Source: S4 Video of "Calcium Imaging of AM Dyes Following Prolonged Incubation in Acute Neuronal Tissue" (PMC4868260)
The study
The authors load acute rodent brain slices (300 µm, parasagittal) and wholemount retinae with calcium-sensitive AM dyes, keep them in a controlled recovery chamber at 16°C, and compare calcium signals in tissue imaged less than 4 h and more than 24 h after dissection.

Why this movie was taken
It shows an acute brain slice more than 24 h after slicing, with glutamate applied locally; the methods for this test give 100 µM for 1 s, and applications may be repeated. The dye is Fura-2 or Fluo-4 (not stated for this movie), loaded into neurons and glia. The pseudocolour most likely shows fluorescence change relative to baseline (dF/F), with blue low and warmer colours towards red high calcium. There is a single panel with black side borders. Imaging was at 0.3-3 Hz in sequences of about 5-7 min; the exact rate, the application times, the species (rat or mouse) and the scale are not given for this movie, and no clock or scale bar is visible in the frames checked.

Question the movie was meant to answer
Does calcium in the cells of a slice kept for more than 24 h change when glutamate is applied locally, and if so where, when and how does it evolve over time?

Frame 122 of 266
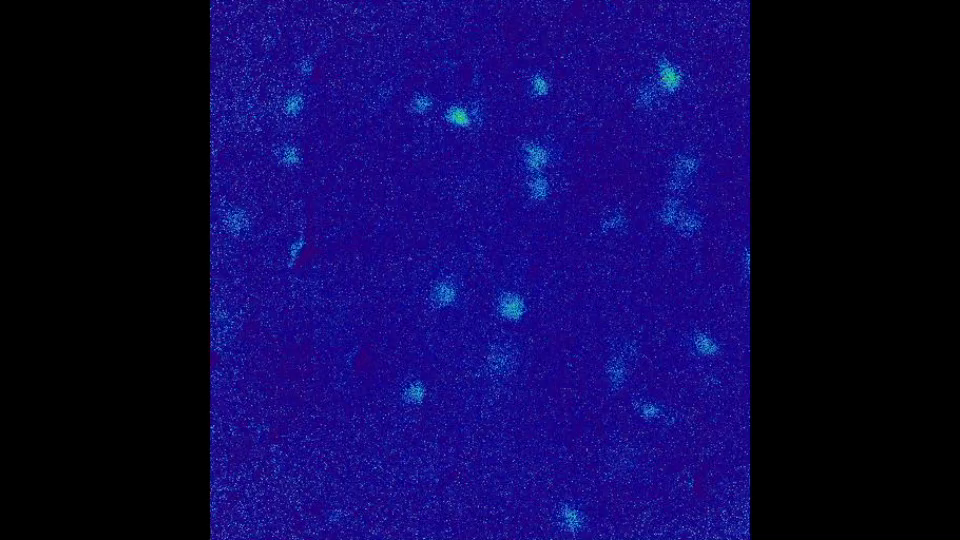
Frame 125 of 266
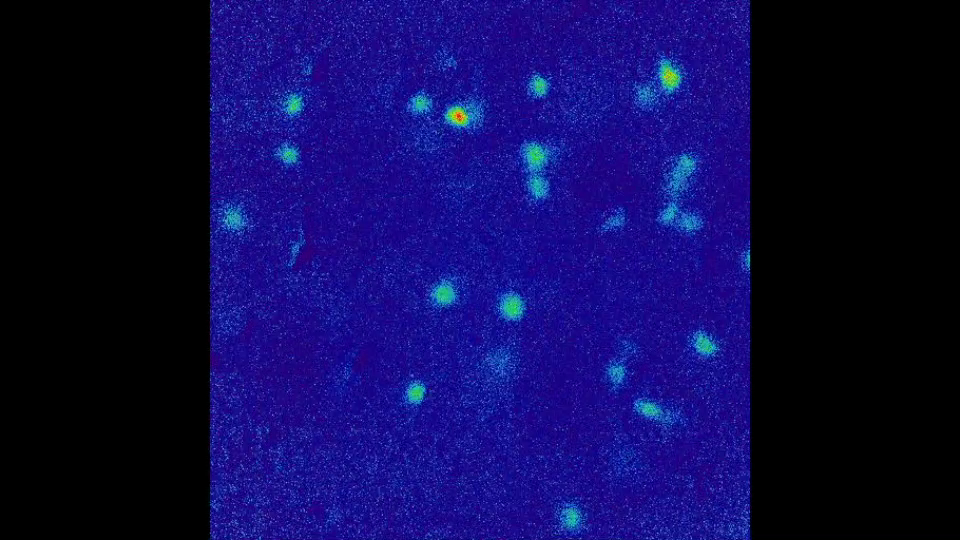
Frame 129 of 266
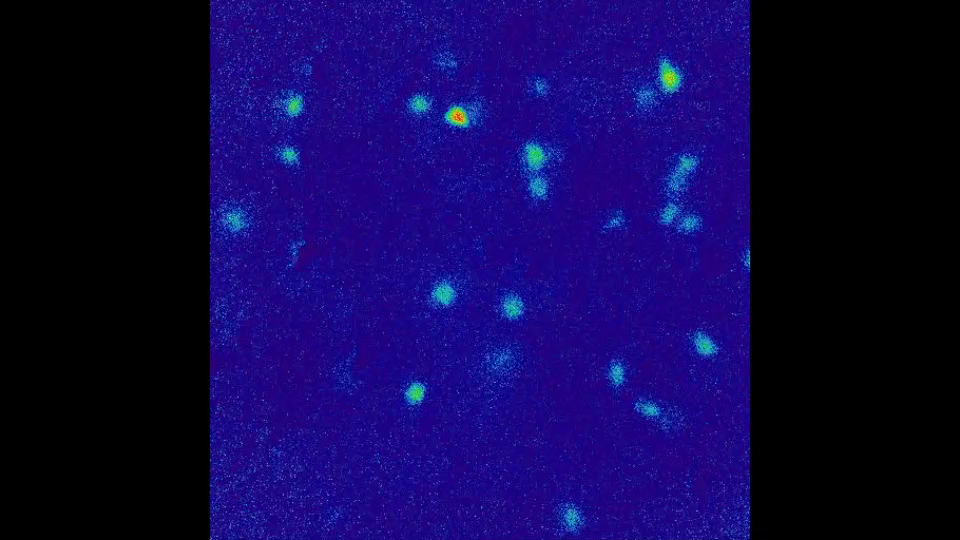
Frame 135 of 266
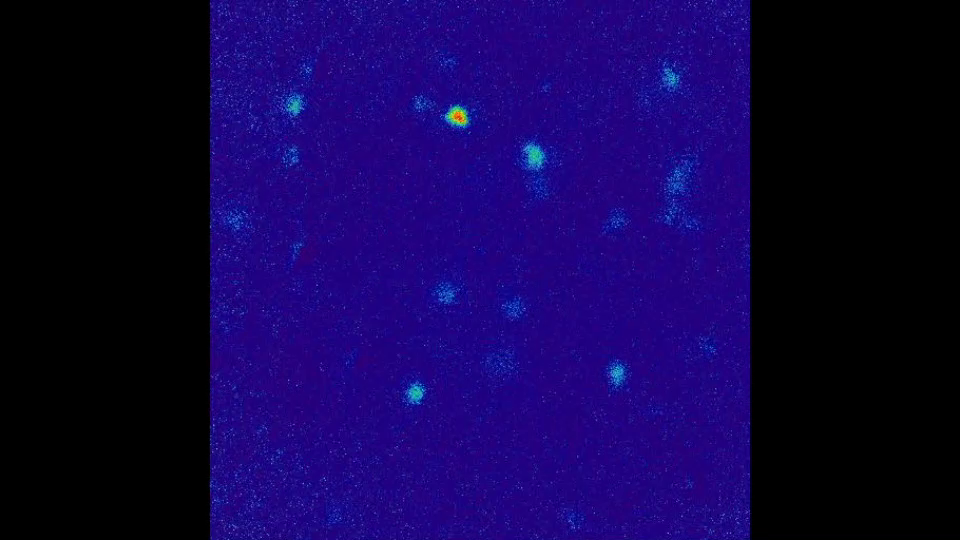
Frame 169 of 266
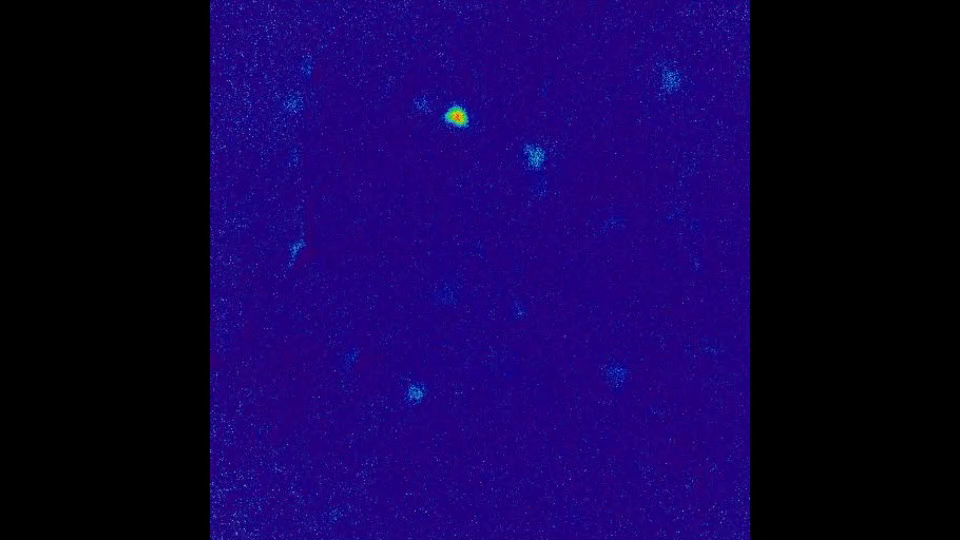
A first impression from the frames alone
One cell switches from ordinary recovery to very slow calcium clearance between the first and second load. After the first load this cell falls alongside the other strongest responder (frames 60-84) and is nearly at baseline by frames 107-121. After the second load it stays near its peak through frames 137-169 and is still strongly raised at frame 184. It gains more at frame 185, then declines gradually and remains raised at frame 266. Neighbours recover, so lingering glutamate is a poor explanation. Near-balanced entry and extrusion, mitochondrial calcium return, sodium-slowed exchange or partial calcium deregulation could explain it. The eventual decline argues against simple death with dye leaking or calcium permanently uncontrolled.

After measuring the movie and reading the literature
One cell stays calcium-loaded after second glutamate dose
In one film of a day-old brain slice given three glutamate puffs, one of 20 clearly responding cells cleared its calcium normally after the first puff but stayed near its peak for more than 60 frames after the second, while a few other cells slowed less or later; the cause is untested.

What cannot be tested comes first. The film is a colour-coded recording of one field, without raw fluorescence, frame rate, sodium or mitochondrial signals, blockers or viability dye. It can show a change in recovery, not its cause.

The change is real in 1 of 20 clear responders. Glutamate arrives near frames 52, 121 and 184. After the first load this cell returns to baseline by frame 118. After the second it remains at about four fifths of its peak at frame 182; the third lifts it further, and it then declines to under half. Against the other cells it is ordinary after load 1, an outlier after load 2, and second slowest after load 3.

Imaging faults do not explain it. Drift is smooth and under 3 pixels, size is stable, and tissue touching the cell recovers. Drift-following spots of three sizes give the same answer. Saturation matters for size but not presence: correcting for it shortens the slow decay to 63-117 frames, still several times the first load's tail. A fall between the same two display levels takes 2 frames after load 1 and 38 after load 3.

Several results narrow the claim. The later loads acted longer, widening responses in fast cells from 8.6 to 10.7 to 11.6 frames. Up to six other cells of 22 also slowed clearly at load 2 or 3, so 'one cell' is the extreme of a minority. The second-strongest responder did not change, and two cells recovered faster. Neither calcium left from load 1 nor growth of the peak predicted which cells slowed. In the KCl film, one cell of 27 spots did the reverse: a plateau first, none on the second dose. The same order was seen in none of three other films, only one of which could test it.

I favour reversible slowing of net clearance under load, helped by a longer second exposure. Mitochondrial return, sodium-weakened exchange and continued entry remain possible. Early, incomplete deregulation is the chief rival; the late decline argues against permanent failure, not against injury.

The paper counts recovered cells (85% at >24 h with glutamate) but does not describe this cell; its Fig 2F traces show nothing like it, and Fig 2E has a milder KCl look-alike. The nearest opened work shows slower clearance after longer glutamate, but little change between equal repeats; single-neuron deregulation is also known, mostly irreversible. What remains new is one reversible, within-cell example: a new case of a known kind, of modest interest.

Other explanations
1. Partial or reversible calcium deregulation (early injury), about 25%. For: day-old slice, one cell with failed clearance for >60 frames, abrupt and cell-specific. Against: it declines, faster late (f236-266 tau about 74 frames), whereas PMC9313431 found recovery rare. No viability dye, so not excluded; it overlaps the main reading.
2. Longer second delivery as the whole cause, about 10%. For: widths 8.6, 10.7, 11.6 frames in fast cells. Against: 2-3 extra frames versus >60 frames of delay; touching halo recovers; most cells slow little. As a contributor it is likely.
3. Dye or display saturation hiding an ordinary decay, about 3%. For: core near palette top about f137 and f190; a saturation correction shortens the slow tau to 63-117 frames. Against: still 4-8 times slower; an equal-level fall takes 38 versus 2 frames; a further rise at load 3.
4. Focus, motion or baseline shift, about 1%. Against: smooth drift, stable area; drift-following spots give the same result.
5. Spontaneous plateau that happened to follow load 2, about 1%. Against: no such event in this cell before load 1 and no gap from the evoked peak. One other cell did rise spontaneously before load 1.

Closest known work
Nearest opened paper: PMC10095050, rat suprachiasmatic cells, 100 uM glutamate: longer exposure slows calcium clearance, linked to sodium load. Same: clearance slows with load. Differs: averages over cells, t1/2 only 13.1 to 19.7 s, equal repeated doses nearly identical.
PMC9313431 (opened): cultured cortical neurons in 100 uM glutamate; stochastic immediate or delayed deregulation of single neurons, recovery rare. Same: cell-by-cell calcium failure. Differs: 40 min exposure, usually irreversible.
PMC6394642 (opened): calcium deregulation and mitochondrial overload in 100 uM glutamate, transient response at 5 uM. Differs: sustained application.
PMC4868260 (source, opened): counts recovered cells only.
PMC11232372 (abstract only): calcium-loaded, injured neurons in neonatal slices; no repeat doses.
Leads from memory, not opened: older work on mitochondrial calcium plateaus after glutamate and on repeated excitatory amino acid doses in hippocampal neurons.
Left as new: one reversible example, within one cell, of quick recovery after a first brief dose and a near-peak plateau after a second.

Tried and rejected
Reading the green channel alone, since green falls again at high values; the palette was inverted instead. Drift, area, halo and ceiling checks, spot size, drift following and a saturation correction did not remove the effect. That the target is simply the strongest cell: first peak predicts slowing weakly (rho 0.44, p=0.05, with drift following; 0.40, p=0.08, without) and the second-strongest cell is unchanged. That leftover calcium carries over: rho 0.00. That each cell's own peak growth explains it: rho 0.11. That the target is unique at load 3: no, another cell ranks first. Repeat in S1-S3: none in the same order. Match to Fig 2F: spacing differs. Ten searches found no matching single-cell change; only open titles and abstracts were covered.

